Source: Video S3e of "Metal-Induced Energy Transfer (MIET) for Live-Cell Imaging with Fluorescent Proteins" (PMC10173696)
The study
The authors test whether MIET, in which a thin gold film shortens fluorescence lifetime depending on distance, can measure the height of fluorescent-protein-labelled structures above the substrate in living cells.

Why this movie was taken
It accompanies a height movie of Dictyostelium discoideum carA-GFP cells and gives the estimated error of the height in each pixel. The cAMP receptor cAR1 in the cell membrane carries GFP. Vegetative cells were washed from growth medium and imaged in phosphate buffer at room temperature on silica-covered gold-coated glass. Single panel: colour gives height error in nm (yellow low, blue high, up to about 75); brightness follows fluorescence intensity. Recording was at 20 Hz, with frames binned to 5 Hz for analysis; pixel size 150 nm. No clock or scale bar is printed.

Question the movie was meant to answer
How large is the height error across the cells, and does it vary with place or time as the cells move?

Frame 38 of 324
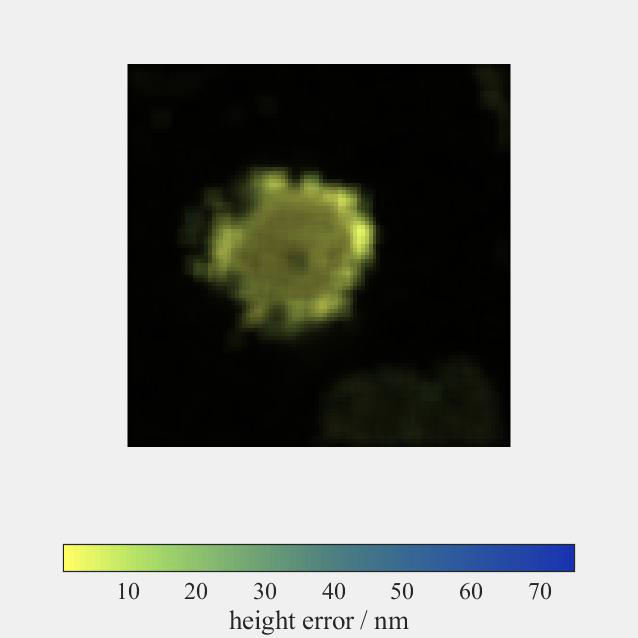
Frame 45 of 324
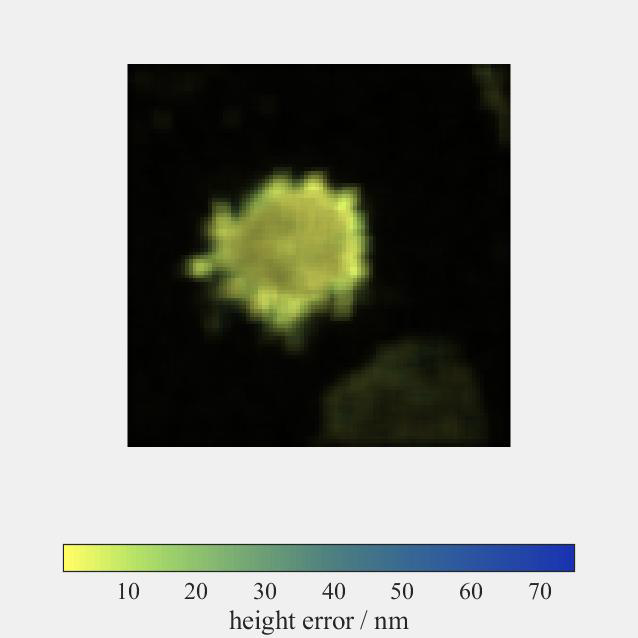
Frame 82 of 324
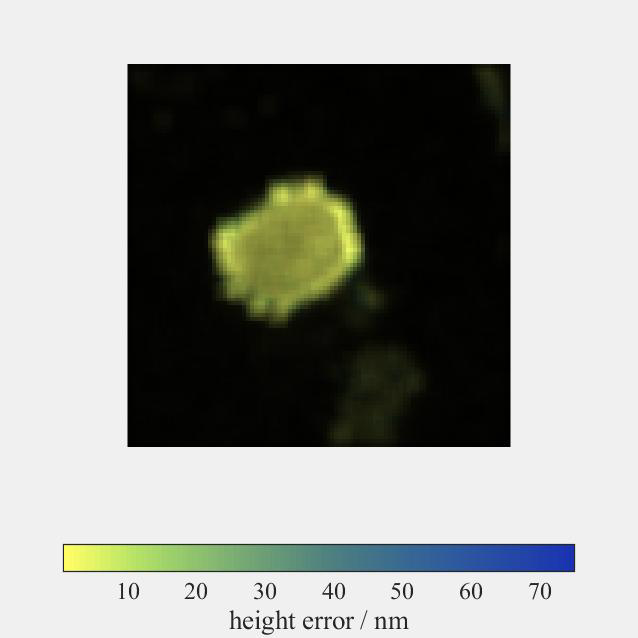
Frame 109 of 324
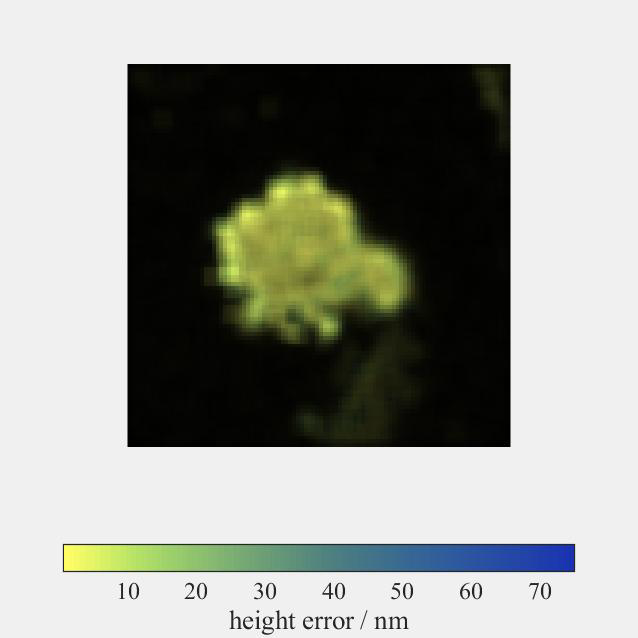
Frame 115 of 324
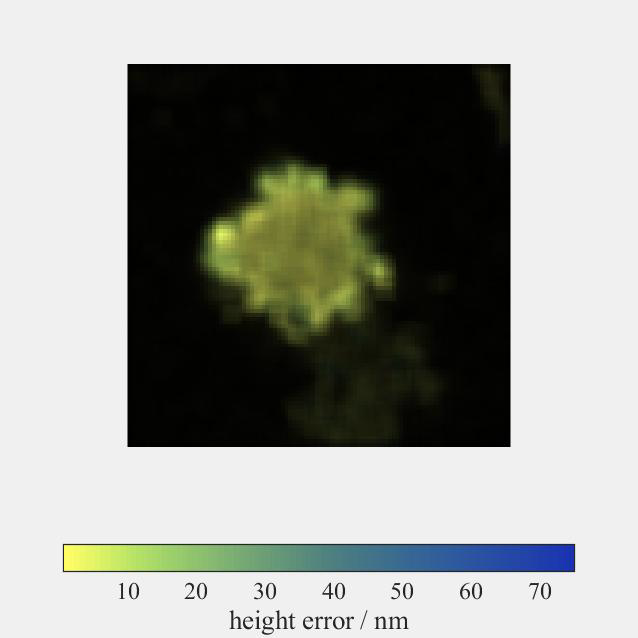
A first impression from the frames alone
A recurring dark ventral spot loses up to half its light but is only a few nm lower. Seen: spots appear around frames 36-41, 100-103, 130-134 and 181-188, then a larger one lasts from about 246 to 304 as the cell rounds up. Frame 84 may show another faint one near the site used in frame 102. From the notes, the late spot is about 1.5 µm across, half as bright as its surroundings and only 4-5 nm lower in the companion map. A dip that small is unlikely to halve the light by quenching alone. Inference: a contractile vacuole docking on the ventral membrane and displacing other labelled membrane is plausible in dilute buffer. Ventral invagination, receptor exclusion or a nucleus pressing down remain possible. The late spot's longer life during rounding raises the possibility that emptying is slower or that volume regulation and cortical tension are linked.

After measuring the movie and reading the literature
A dark patch suddenly opens under an amoeba
In one amoeba, small dim spots came and went on the glowing underside, and once a disc 2 to 3 micrometres wide lost more than half of its glow within two movie frames and regained it in about three seconds, with no measurable drop toward the surface; the cause is untested.

What cannot be tested comes first: there is no vacuole marker, no osmolarity change and no raw lifetime data, and the striking event happened once, in one vegetative cell, and not in the one developed cell.

Small dim patches do come and go on the amoeba's underside. A blind search found all four named spots, but also ten other persistent dark tracks, and two of the four vanished at a stricter threshold. They are the deeper end of ordinary membrane texture, which is even stronger in the developed cell (250 tracks). They occur at changing places, as first reported. Their mean height differences, -0.4 to -4.0 nm, do not account for a quarter to a third less light.

The late spot is two processes. As the cell retracts its centre dims slowly, about 4 nm lower than control membrane. Then between frames 279 and 281 a disc opens: intensity relative to the opposite half of the cell falls from 0.64 to 0.29, reaching 3.7 µm2 at the stated pixel size, or about twice that by the supplement's scale bar. It regains its earlier level in about 3 s at the stated 5 Hz. Neighbouring regions remain steady, so display scaling or focus is unlikely.

During this event height differs from control by +0.3±1.0 nm and from the same site beforehand by +2.1±1.4 nm. Quenching alone would need a fall of about 20 nm by my model, which brackets the published curve. Displacement of unquenched overlying membrane also predicts a large apparent fall. The first reader was therefore right about quenching, while the docked-vacuole displacement is not favoured for this event.

I infer that labelled membrane was briefly missing from that part of the focal volume. A large vacuole or post-lysosome opening underneath would do this, but is untested. Against it, receptor diffusion would take 11 s or more to refill the disc, so retrieval or flow would be required, and narrow-pore discharge need not clear so much membrane. A steep invagination also remains possible, although the rim shows no rise in height. Height estimates in the dark disc rest on few photons and may include blur.

A scan that recovered 29 of 30 injected events showed no clear counterpart in the developed cell. The source paper, including Figures 2, 3, S6 and S8, does not report the event. The nearest paper opened describes vacuole filling and expulsion with a vacuole marker; only the receptor-poor disc at unchanged apparent height is left as new.

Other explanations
1. Vacuole above the membrane displacing other labelled membrane (first reader): about 15% for the abrupt event. For: slow dimming with -3.9 nm has the right sign. Against: removing 20-30% of unquenched light should lower height about 6-9 nm; the four small spots showed -0.4 to -4.0 nm and the event +0.3 nm. If the displaced label is itself partly quenched, it is not excluded, notably for small spots.
2. Ventral invagination or macropinocytic cup carrying membrane out of focus: about 25%. For: centre and 3-6 pixel annulus rose slightly (+2.1±1.4, +1.7±1.0 nm). Against: the rim annuli did not rise (-0.2±0.6 and -1.6±0.4 nm), and 0-5% of disc pixels exceeded 55 nm. Steep walls could hide.
3. Damage or a membrane wound in a retracting cell: about 10%; footprint fell from about 34 to 17 µm2. Untested.
4. Quenching by closer approach: under 3% for the event; needs about a 20 nm drop.
5. Nucleus pressing down: under 5%; too abrupt.
6. Scaling, focus, bleaching: under 3%; reference regions steady.
7. Ordinary texture for the small spots: about 40%, raised because 14 tracks occur and the two earliest named spots fail the stricter threshold.

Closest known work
Nearest opened: PMC7262877 (passages). Dictyostelium contractile vacuoles in water fill and expel; dajumin-GFP vacuoles persist 33.5±1.8 s; postlysosomes are about 2 µm wide and fuse with the plasma membrane. Same: organelle size and behaviour. Differs: marker on the vacuole, pure water, no plasma-membrane receptor signal and no height.
PMC9344532 (passages): review; discharge is a focal kiss-and-run event. Differs: no receptor-poor disc or MIET.
PMC3770602 (passages): cAR1 diffusion value; its spreading argues against simple refilling here.
PMC3315810 (Essid 2012): probably closest, not available, not read.
Left as new: only a single unlabelled observation that receptor signal vanished from a ventral disc at unchanged apparent height.

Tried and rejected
My earlier claim that spots recur at one site from f130 was dropped: blind tracks also lie at other places (f162-165, f184-188, f211-226). First MIET calculation failed (NaN) and was rewritten. Dips at f79 and f94 lie near the moving edge. A recovery exponential (29 frames) mixes closure with later rounding and is unused. The correlation of intensity and height difference over f230-324 was weak, -0.26. Regularity of intervals not tested.

